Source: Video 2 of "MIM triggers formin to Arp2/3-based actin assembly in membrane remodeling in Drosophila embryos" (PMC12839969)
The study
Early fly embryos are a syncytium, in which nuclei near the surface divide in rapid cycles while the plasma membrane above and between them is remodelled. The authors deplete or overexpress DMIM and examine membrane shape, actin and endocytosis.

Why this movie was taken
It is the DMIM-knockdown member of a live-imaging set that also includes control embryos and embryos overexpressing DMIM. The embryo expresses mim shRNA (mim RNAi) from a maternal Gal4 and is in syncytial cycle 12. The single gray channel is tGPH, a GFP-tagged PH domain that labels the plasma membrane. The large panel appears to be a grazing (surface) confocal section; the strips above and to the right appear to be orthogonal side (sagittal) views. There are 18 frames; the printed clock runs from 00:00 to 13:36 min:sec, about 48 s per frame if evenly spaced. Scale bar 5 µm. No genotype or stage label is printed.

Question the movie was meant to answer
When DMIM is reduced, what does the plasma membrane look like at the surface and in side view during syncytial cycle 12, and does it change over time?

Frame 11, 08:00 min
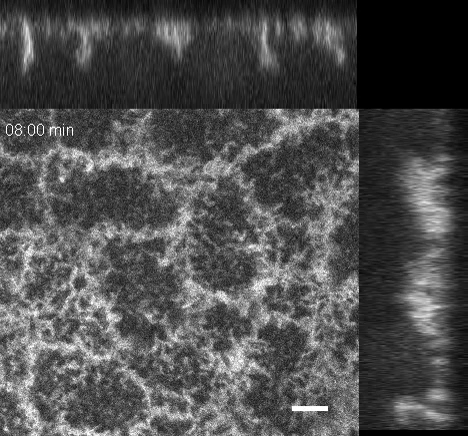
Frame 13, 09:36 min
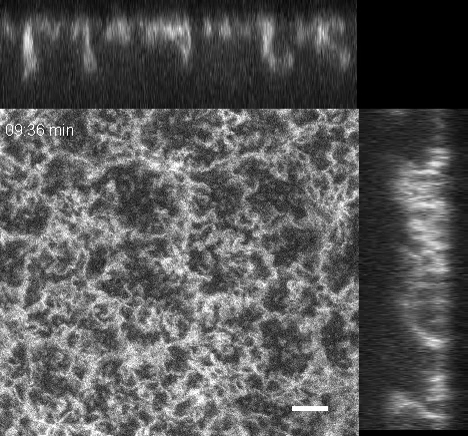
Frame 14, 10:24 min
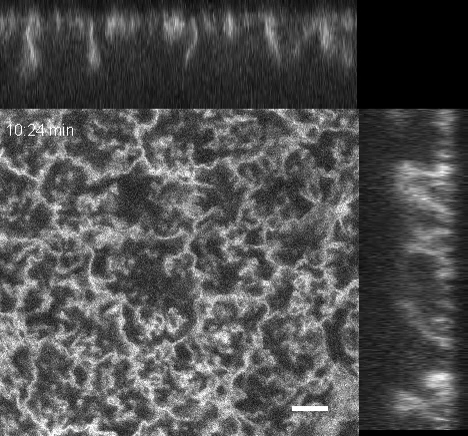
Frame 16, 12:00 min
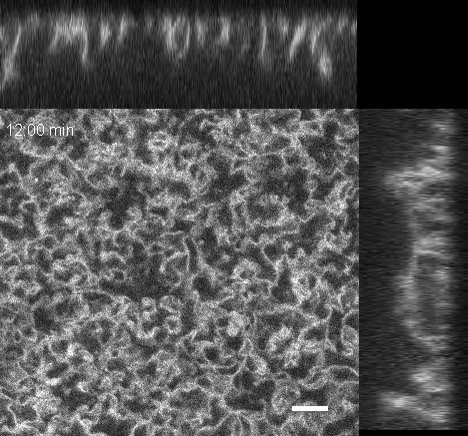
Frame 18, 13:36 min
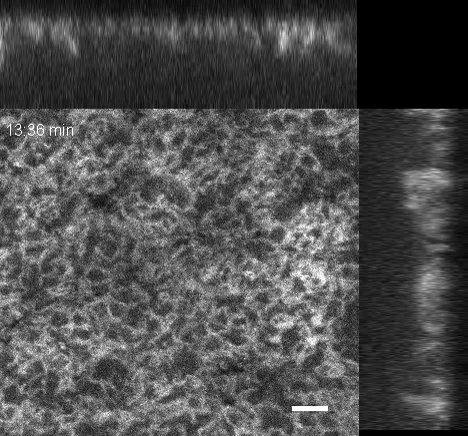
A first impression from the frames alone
Fine apical folds deepen into many narrow projections between the furrows while their lateral spacing stays about the same. Frames: caps are covered by a winding mesh by 09:36. By 11:12-12:00 the side view shows many narrow tGPH projections between furrows, about 5-6 µm deep by my earlier estimate, while the surface mesh keeps a similar spacing. The companion control has a thin apical rim at this time. Inference: excess membrane seems to be stored by lengthening existing folds rather than adding or coarsening them, as in a buckled sheet whose wavelength is set by the cortex. The projections come close to furrow depth, so cap folds and furrows may differ less than assumed when DMIM is low. Alternatives are newly delivered membrane, blocked uptake, or oblique furrows crossing the slice.

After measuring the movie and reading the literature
Cap membrane crumples deeper in one DMIM-depleted embryo
In the one DMIM-depleted fly embryo filmed, projections of the membrane above the nuclei become modestly deeper late in the division cycle (24 of 40 reach beyond 3 µm, against 10 of 35 earlier), but they stay shallower than the furrows, the control changes in the same direction later, and fixed spacing cannot be shown.

The central test of the claim, constant fold spacing, failed. My intercept measure gave a flat 2.5-2.7 µm, but a phase-randomised image gave 2.5 too, and autocorrelation hints at slight refinement with an insensitive measure. The buckled-sheet reading therefore has no direct support. Nor do the projections approach furrow depth: furrows reach about 7-11 µm, cap ridges mostly 2-5 µm.

What is seen is narrower. Early fly embryos build furrows between dividing nuclei. In this one DMIM-depleted embryo, a winding mesh fills the caps above the nuclei from about 09:36 and the side view shows narrow ridges between furrows. With furrows excluded, 24 of 40 cap ridges in frames 13-16 reach beyond 3 µm, against 10 of 35 in frames 9-12. In the control the fractions are 11 of 31 and 10 of 43. The change is modest and not smooth: cap medians are 3.11, 2.72, 3.27 and 4.03 µm in frames 13-16. The same structures are counted more than once across frames. Only two ridges were followed by hand, and most of one's growth came before frame 13.

The control weakens the contrast. Its cap ridges also deepen, from frame 16, and its caps also brighten at a matched plane, from 0.03 to 0.37 coverage against 0.07 to 0.52 in the knockdown. The texture differs, puncta against mesh, but no chromosome marker fixes stage. Late ruffling that is merely earlier or stronger cannot be excluded.

The phenotype is largely in the paper. Fig 2B shows the tangled surface and branched side view, and Fig 5I shows an F-actin and Dia mesh across caps in both mim RNAi and dmim embryos. Protrusions are longer and more numerous, dye uptake is lower in dmim, and furrows are shorter. One result points the other way: in Fig 9E, mim RNAi protrusions shorten by metaphase. A reviewer asked whether perpendicular cap protrusions are affected; I found no depth measurement in what I read. The nearest outside precedent is cellularization, where protrusions fail to retract without dynamin.

Cause is untested: this movie has no uptake, actin or tension readout, and light microscopy here cannot tell folds from packed protrusions. What remains new is a rough depth measurement in one embryo. Staged z-stacks from several embryos with an actin label would be needed. Six source figures (3, 6, 8, S4-S6) were not opened.

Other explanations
(a) Packed filament-like actin protrusions rather than continuous folds: about 45%, overlapping with the best explanation. For: STED filaments. Against: winding lines in frames 14-16. Resolution does not separate them.
(b) Normal late-mitosis surface ruffling, earlier or exaggerated: about 45%, overlapping. For: control coverage rises to 0.43 and control cap ridges deepen from frame 16. Against: control caps show puncta, not mesh. Stage cannot be matched without chromosomes.
(c) New membrane delivery: untested, about 20%, overlapping.
(d) Buckled sheet with wavelength set by the cortex: about 5%. Fixed spacing failed its null; no mechanics imaged. Fig S3D reports no significant change in membrane myosin.
(e) Oblique or branched furrows: about 15% as the full account; explains some slanted ridges in a check, not mesh filling whole caps.
(f) Focus change: about 10%. Plane depth varies 1.65-2.59 µm in frames 10-17, but this cannot deepen ridges in the side view.

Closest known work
Nearest: PMC12839969, the source paper (opened): same genotype, surface mesh and excess protrusions shown. Left as new: a depth measurement over the caps in one embryo.
PMC3753550 (opened, keyword passages): in cellularization, villous protrusions elongate and broaden, then are reabsorbed by dynamin-dependent endocytosis; shibire embryos fail to flatten. Same idea of unretrieved membrane; different stage and gene; I saw no spacing claim.
PMC4359736 (opened, keyword passages): dynamin inhibition in syncytial cycles blocks metaphase furrow ingression. Same stage and furrow effect; I saw no cap folds described.
PMC10445802 (not opened, abstract): endocytic recycling feeds furrow ingression.
One search on cortical wrinkling gave no relevant cell case.

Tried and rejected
Automatic cap masking by deep signal: failed, depth-dependent background. Intercept spacing as proof of constancy: failed its phase-randomised null. Autocorrelation second peak: amplitude at most about 0.04, unusable. Whole-field coverage: includes furrows and rises in the control too (0.38 to 0.51, frames 10-14), replaced by the cap-only test, which did not separate genotypes cleanly. Rank tests (p about 0.01-0.02): frames of one embryo are not independent and windows were chosen after viewing, so not used as evidence. Frame-to-frame correlation (0.40-0.50 from 11-12 to 15-16, then 0.26 and 0.08): includes furrows, so weak support for ridges persisting in place.

